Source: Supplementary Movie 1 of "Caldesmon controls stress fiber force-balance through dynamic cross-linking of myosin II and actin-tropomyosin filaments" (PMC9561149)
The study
The authors ask what Caldesmon, a protein that binds both actin and myosin II, does in the contractile actomyosin bundles (stress fibers) of non-muscle cells. They compare wild-type human osteosarcoma U2OS cells with Caldesmon knockout lines, including how the cells migrate.

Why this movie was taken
It is the wild-type control of the wound healing assay for collective migration; companion movies show two knockout lines. Unmodified U2OS cells were grown to a uniform monolayer in a fibronectin-coated 12-well plate, and a strip was scratched away with a 200 µl pipette tip. Phase contrast, single panel, 10x objective, no fluorescent marker. The stated interval is 10 min for 24 h, but the printed clock and frame count suggest about 12 min per frame. Clock at top left; scale bar 400 µm. The magenta outline appears to be the software's trace of the open wound area, and the blue bar gives a measured wound width. The white sentence at the top is unfilled placeholder text.

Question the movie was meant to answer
How does the scratched area change over about a day in wild-type cells, and how do the cells bordering it behave?

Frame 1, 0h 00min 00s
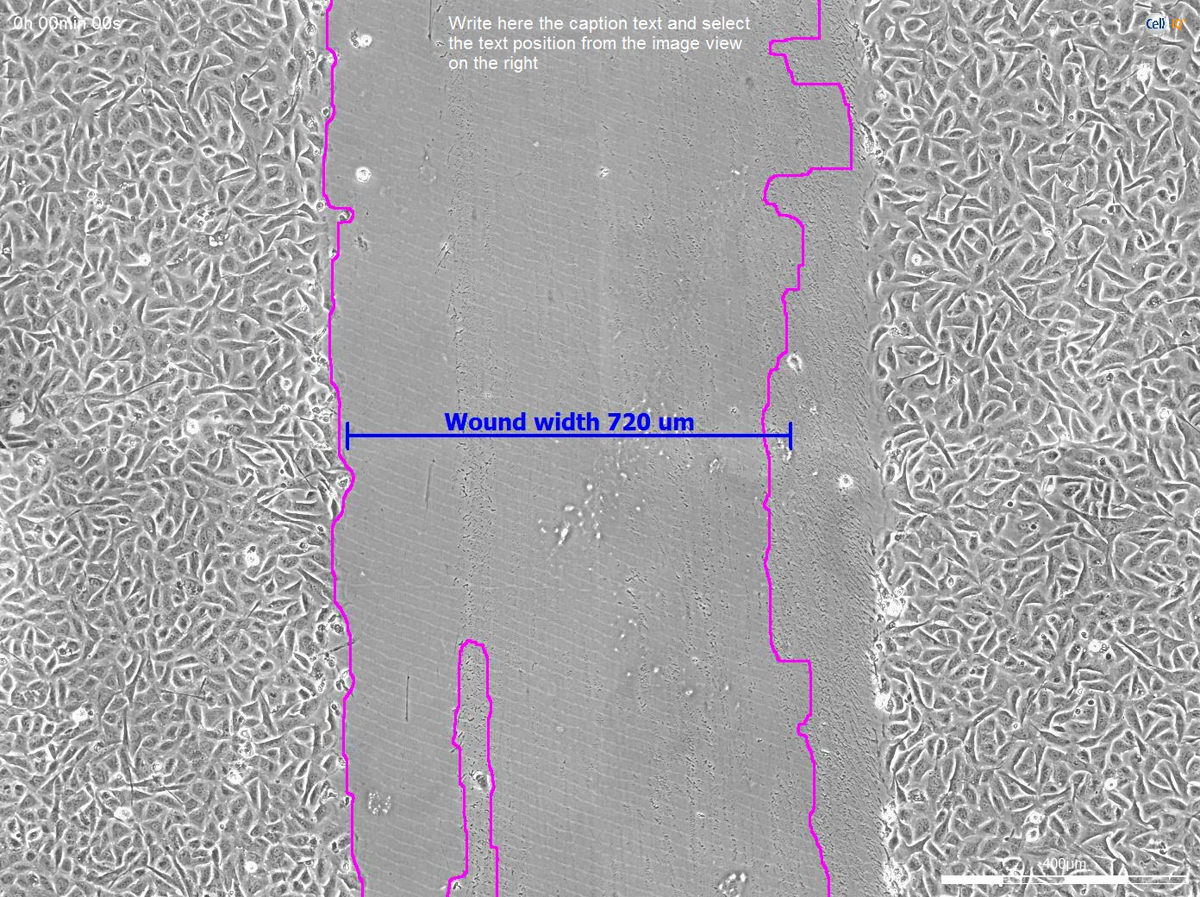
U2OS osteosarcoma cells form two confluent sheets facing a strip just cleared by the pipette tip, and the assay asks how wild-type cells, with Caldesmon intact, recolonise it. In migrating cells generally, loss of neighbours on one side favours polarisation toward free space: actin polymerisation pushes out a lamellipodium, integrins grip matrix such as fibronectin, and myosin II pulling on stress fibers tenses the adhesions and helps bring the cell body and rear forward. Caldesmon binds both actin and myosin II, so it could tune that contractile step, but phase contrast shows only cell shape and movement, not the bundles.

Migration has not visibly begun. The spindle-shaped and polygonal cells are tightly packed in varied orientations, and both borders are fairly straight, with no broad protrusions or cells streaming inward. Rounded, bright cells along the edges, especially the right one, were probably damaged or loosened by the scratch; those within the sheets could be dividing or dying. The gap holds only a few rounded cells and debris.

The software mistakes rough, cell-free substrate, perhaps scraped plastic or residual matrix, for cells, placing the right boundary well inside the true one. The real gap is nearer 880 µm than 720 µm, so early closure should be judged from the cells themselves.

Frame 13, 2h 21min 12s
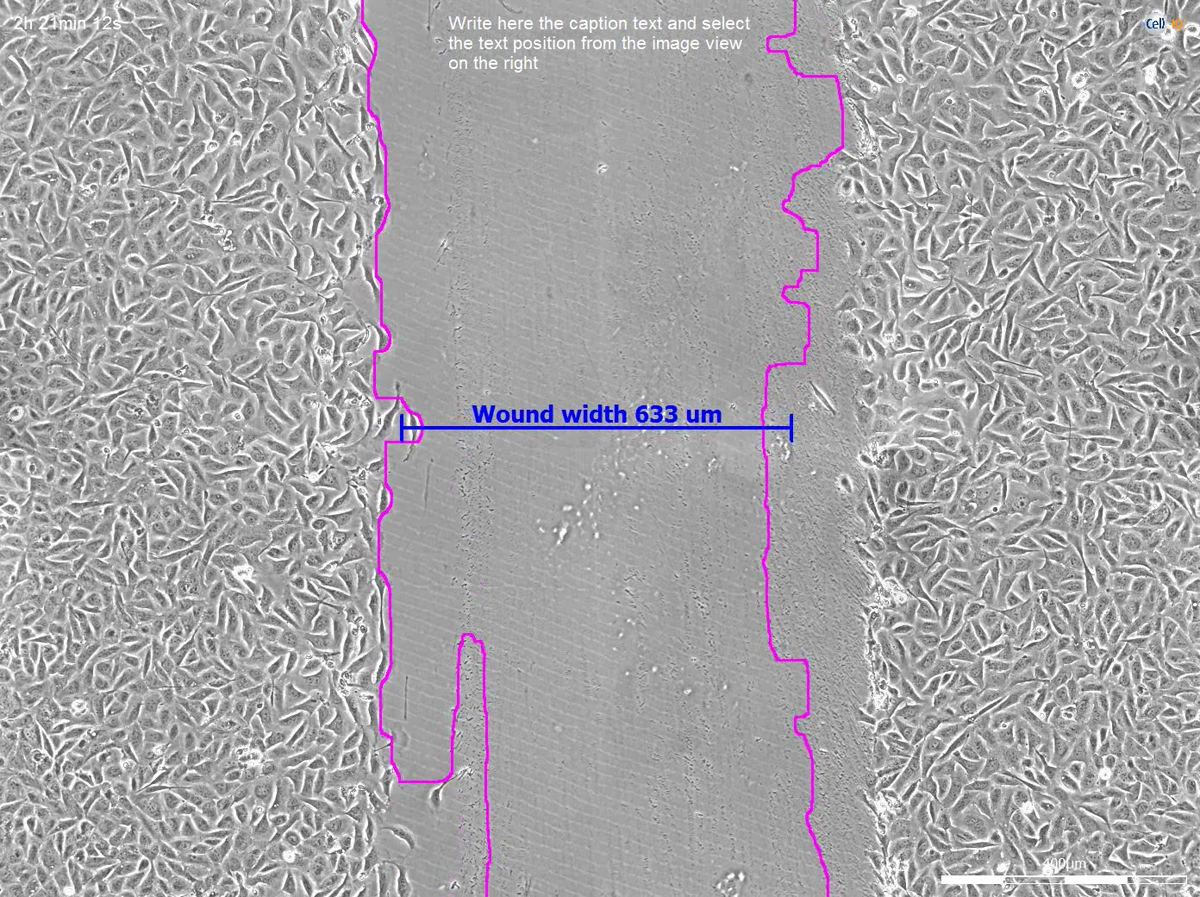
Both sheets have started to move into the gap, the left one much faster. Its margin moves about 80–90 µm inward at a nearly even 35 µm per hour, already detectable in the first 25 minutes, while the debris-lined right margin gains only about 20–35 µm. Border cells therefore repolarise and protrude without a clear resting phase. Over two hours, migration and spreading explain this advance better than division.

The left front stays largely continuous, with small cell-sized bulges and a few cells lying just ahead of it, so most border cells move together rather than scattering. Movement is concentrated at the edge: in the first hour cells within about 100 µm of the left margin drift roughly 20–25 µm per hour, those 200–300 µm back only about 3, rising to about 12 in the second. Recruitment therefore seems to spread backward, as front cells vacate space or pull on followers. Actin-driven protrusion and myosin II contraction are the likely motors, but neither is visible here.

Some isolated cells in the gap survived: one rounded near the right sheet has become elongated, and others near the left sheet have spread, so they probably reattached.

The drop from 720 to 633 µm comes almost entirely from the left side, because the software's right boundary still follows rough substrate. The real gap is nearer 770–780 µm.

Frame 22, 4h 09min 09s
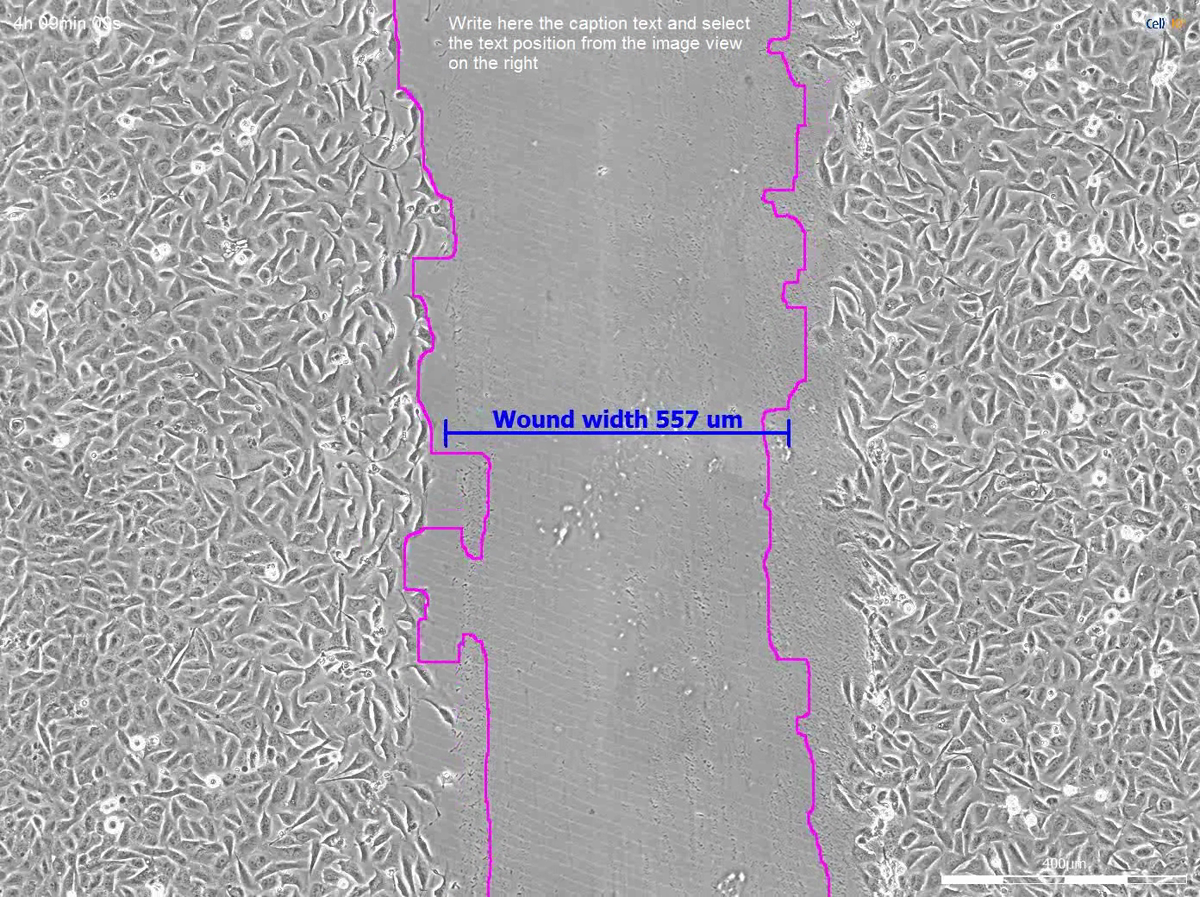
Both sheets keep migrating into the gap, and the left still leads. Its margin gains roughly 60–70 µm in 1.8 h, the same pace of about 35 µm per hour as before, against about 25–35 µm for the right, which now moves faster than in the first two hours. Debris or scraped matrix along the right edge may have delayed its start. The left front stays mostly connected but undulates more, and cells behind it look less tightly packed, as if border cells spread forward and followers move into the space. Cells 200–300 µm behind the left margin now drift gapward at about 13 µm per hour and those 300–400 µm back at about 7, so recruitment has reached deeper than in the first hour. Such coordinated movement probably depends on protrusion, adhesion turnover and stress-fiber contraction.

The cells that lay just ahead of the left margin have been reached by the advancing sheet.

More cells have become round and bright within both sheets. Many are probably entering mitosis, though some could be dying; they are too scattered to explain the advance.

The software's 557 µm understates the gap, because it counts rough substrate as covered on both sides; the real width is nearer 680 µm.

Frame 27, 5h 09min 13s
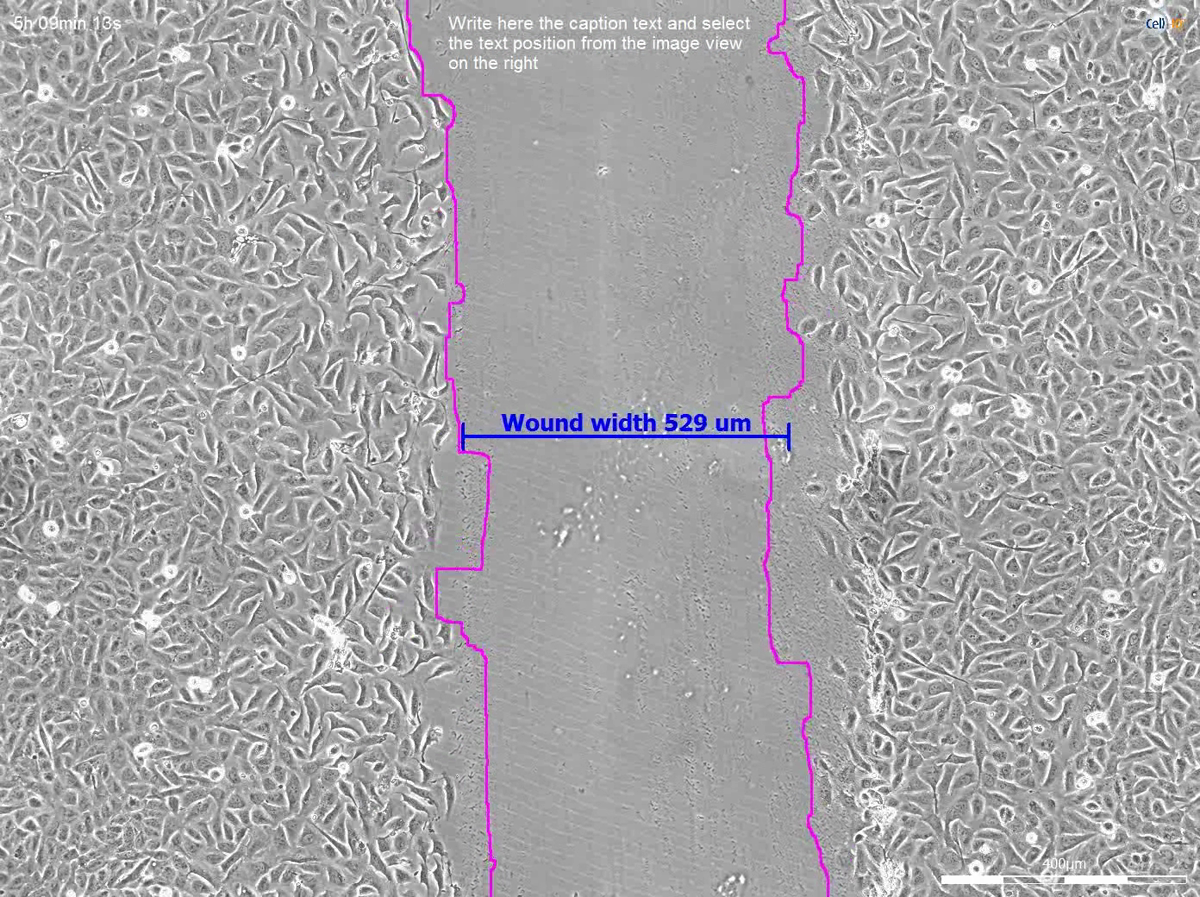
Both sheets keep closing the gap. The left margin gains roughly 20–30 µm in the hour, a little below its earlier 35 µm per hour. The right side nearly keeps pace this time: along its upper half border cells have moved perhaps 20–30 µm inward, and lower down perhaps 10–30 µm. There, debris stays in place while some cells lie ahead of it, so it does not block migration completely.

Left-side border cells are more spread out, with smooth, pale areas between their bodies. These are probably thin lamellae, although bare substrate could look similar. The looser packing reaches several rows back, supporting followers moving into space opened by the front; cells 200–300 µm behind the left margin now drift at about 17 µm per hour. Stress-fiber contraction probably helps pull cell bodies forward.

Division now has direct support: behind the left margin, a flat cell rounds up, becomes a bright pair about 25 minutes later, and the pair then flattens. Other doublets suggest more mitoses, which refill the sheet but cannot account for the hourly advance.

The software's 529 µm still counts rough substrate as cells; the real gap is nearer 620–630 µm.

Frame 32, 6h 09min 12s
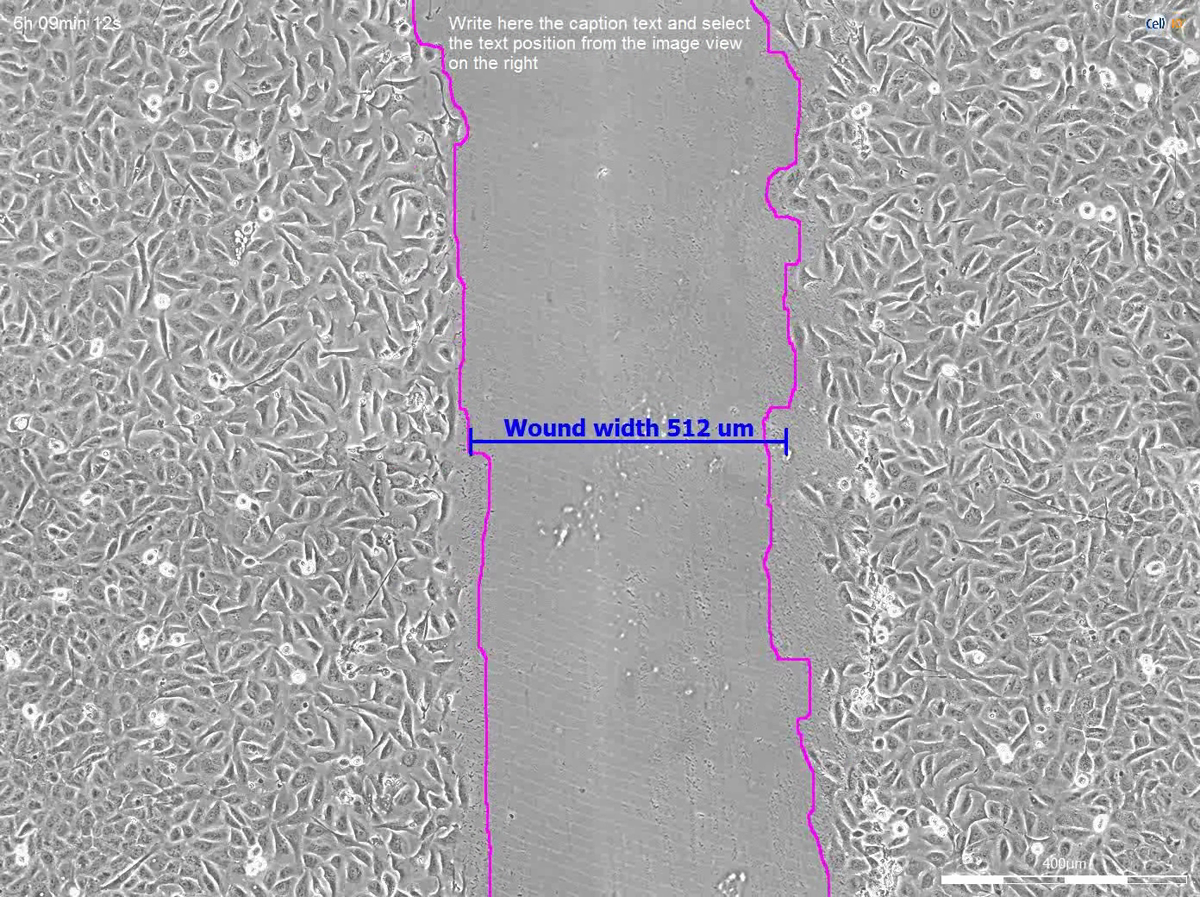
Both sheets continue to close the gap, but more slowly. The left margin gains roughly 10–20 µm in the hour, about half its earlier pace, and the right perhaps 5–20 µm. In the lower right, border cells now reach further beyond debris that has hardly moved, so they must be passing around or over it.

Cells well behind the left margin have not slowed with it: to about 200 µm back they still drift roughly 20 µm per hour, and 300–400 µm back about 13. The edge may slow partly because its cells have finished spreading, while followers still close up behind them.

The left border cells still point in mixed directions, yet few leave the sheet. U2OS cells are mesenchymal, so this advance probably needs only loose cell-cell contacts: cells repelled by crowded neighbours tend to move toward free space, and contraction then brings their bodies forward. Debris on the left sheet, a few rows back, shifts gapward by perhaps 30 µm, suggesting that followers carry it along.

Another division is visible deep in the left sheet: a rounded cell becomes a doublet after about 35 minutes, then a separated pair.

The software's 17 µm drop probably understates closure, since rough substrate beyond the cells was already counted as covered; the real gap is roughly 590–605 µm.

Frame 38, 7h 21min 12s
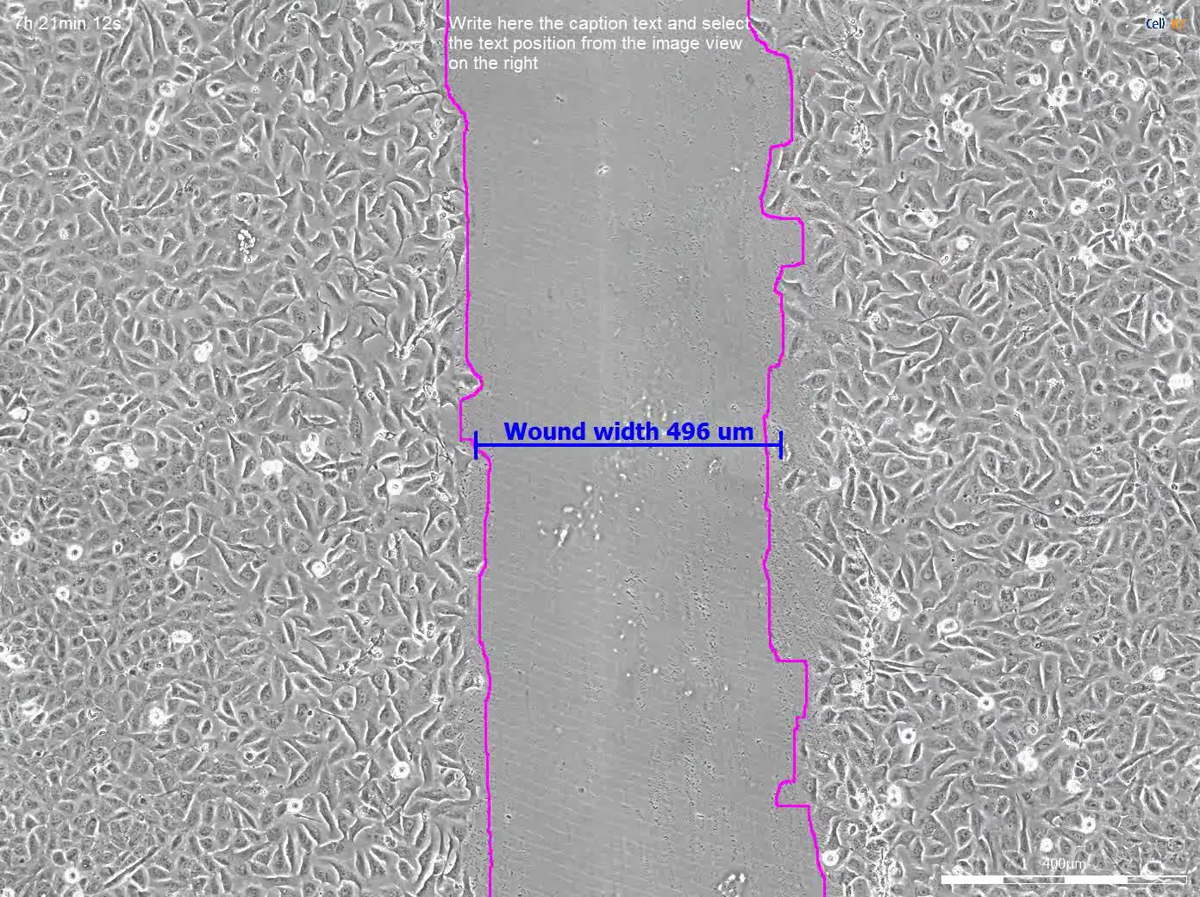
The wild-type sheets keep closing the gap without speeding up, and the right sheet now moves at nearly the pace of the left. Border cells on each side gain roughly 20–30 µm in 1.2 h, with the left upper corner moving further. Few cells leave the fronts.

Cells behind the right front move too. Two cells about 200 µm back round up, become bright doublets within 12–25 minutes, and drift perhaps 20 µm gapward over about 50 minutes. Rounded mitotic cells adhere weakly and crawl little, so their neighbours probably carry them. This suggests that the advance reaches many rows back rather than depending on border cells alone. Followers could be pulled through cell contacts, or simply move into space freed ahead; the movie cannot separate these.

The 16 µm drop in the software's width is again too small: along the lower left its boundary stays on rough substrate while cells approach it from behind. The real gap is nearer 540–560 µm.

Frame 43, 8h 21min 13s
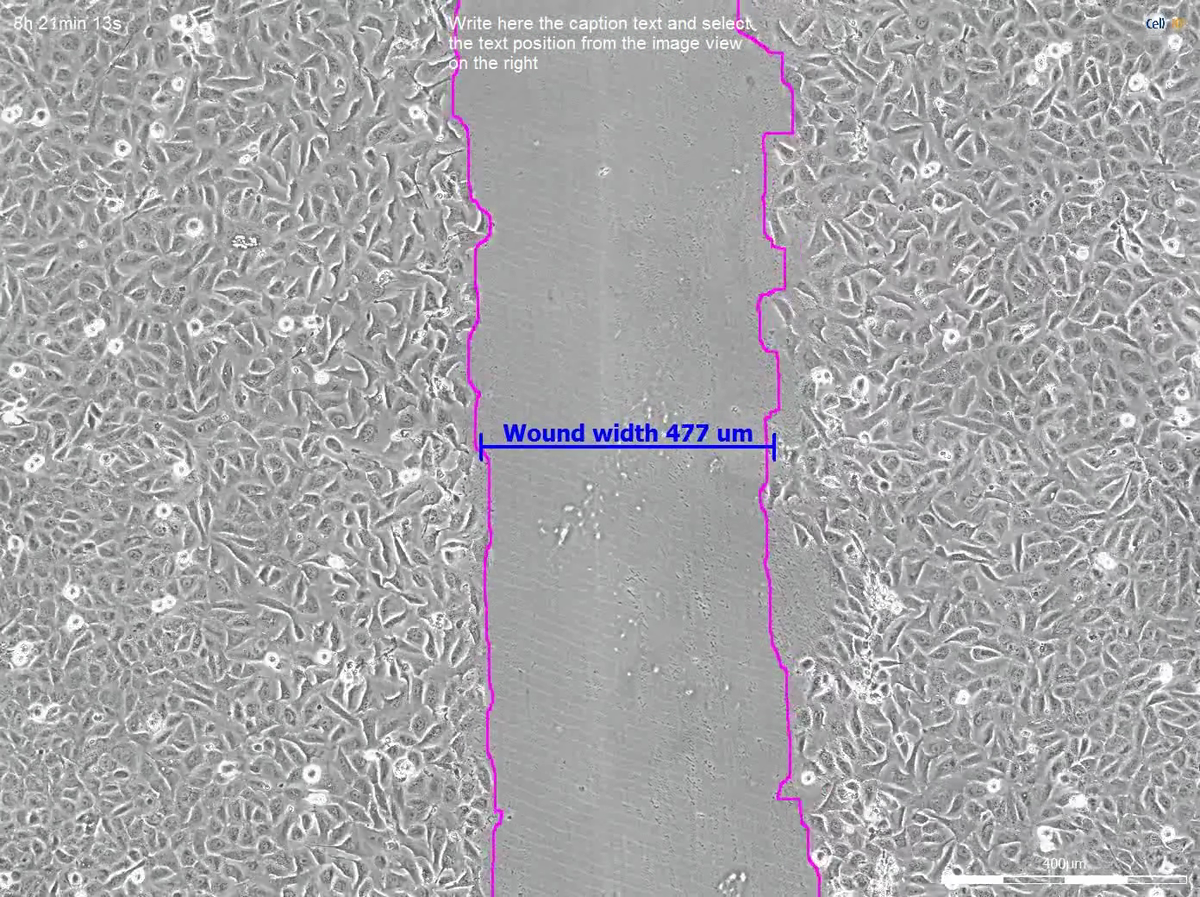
The wild-type sheets keep closing the gap at a similar pace to the past two hours. Border cells on the left gain roughly 15–25 µm in the hour and those on the right perhaps 10–20 µm, and both fronts stay connected.

Motion in the left sheet still fades with depth, but a broad band now moves almost as one. Cells drift gapward at about 13–15 µm per hour out to some 300 µm from the margin, about 10 at 300–400 µm, and only 4–6 beyond. This is expected if border cells free space and followers fill it in turn, although slowly decaying pull through contacts could look similar. Dividing cells scatter around this trend: two pairs about 80–130 µm back shift only some 7–16 µm, while a round cell about 240 µm back moves nearly 30 µm. Single rounded cells are therefore weak guides to how the sheet moves.

Debris follows the same gradient: the clump about 65 µm behind the front is carried a further 10–15 µm, while another some 390 µm back changes shape without advancing.

The software's 19 µm drop is somewhat too small, since cells at the lower left are still catching up with its boundary; the real gap is nearer 510–530 µm.

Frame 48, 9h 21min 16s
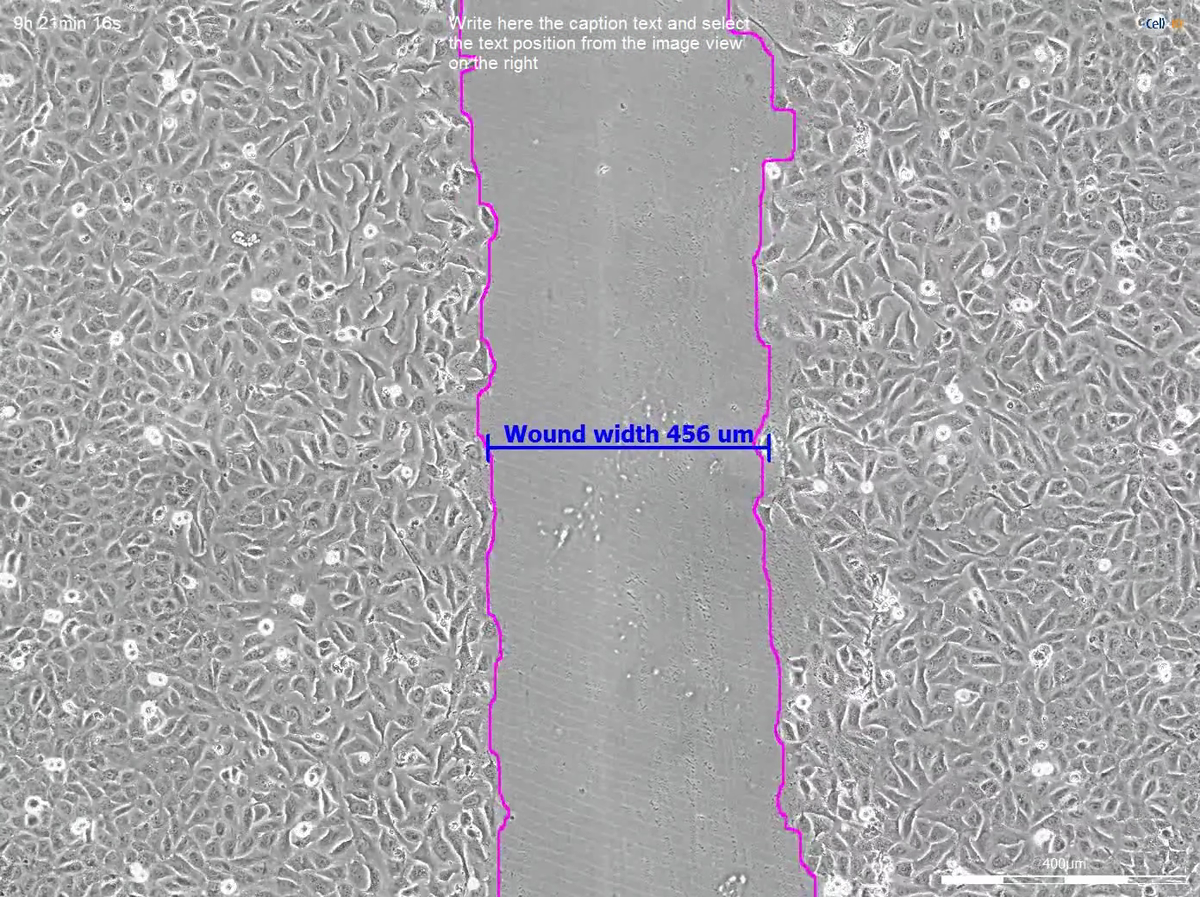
The wild-type sheets keep closing the gap, but a little more slowly. Border cells on each side gain only about 10–20 µm in the hour, with no pause or burst. The left front moved at about 35 µm per hour during the first four hours, so it has lost roughly half its speed. Looser packing behind the front may reduce crowding and so the drive toward free space, or an early response to wounding may be fading.

A cell at the upper right margin rounds up by about 8h 45min, probably to divide, and shifts perhaps 15 µm gapward while remaining round. Roughly 500 µm inside the left sheet, a rounded cell becomes a doublet within 12 minutes but hardly moves, again supporting motion that fades with depth.

About 130 µm behind the left front, one cell stretches into a thin spindle roughly 150 µm long, largely along the wound. A rear that fails to detach could explain this, but its adhesions are not visible.

The real gap is roughly 485–505 µm, against the software's 456 µm.

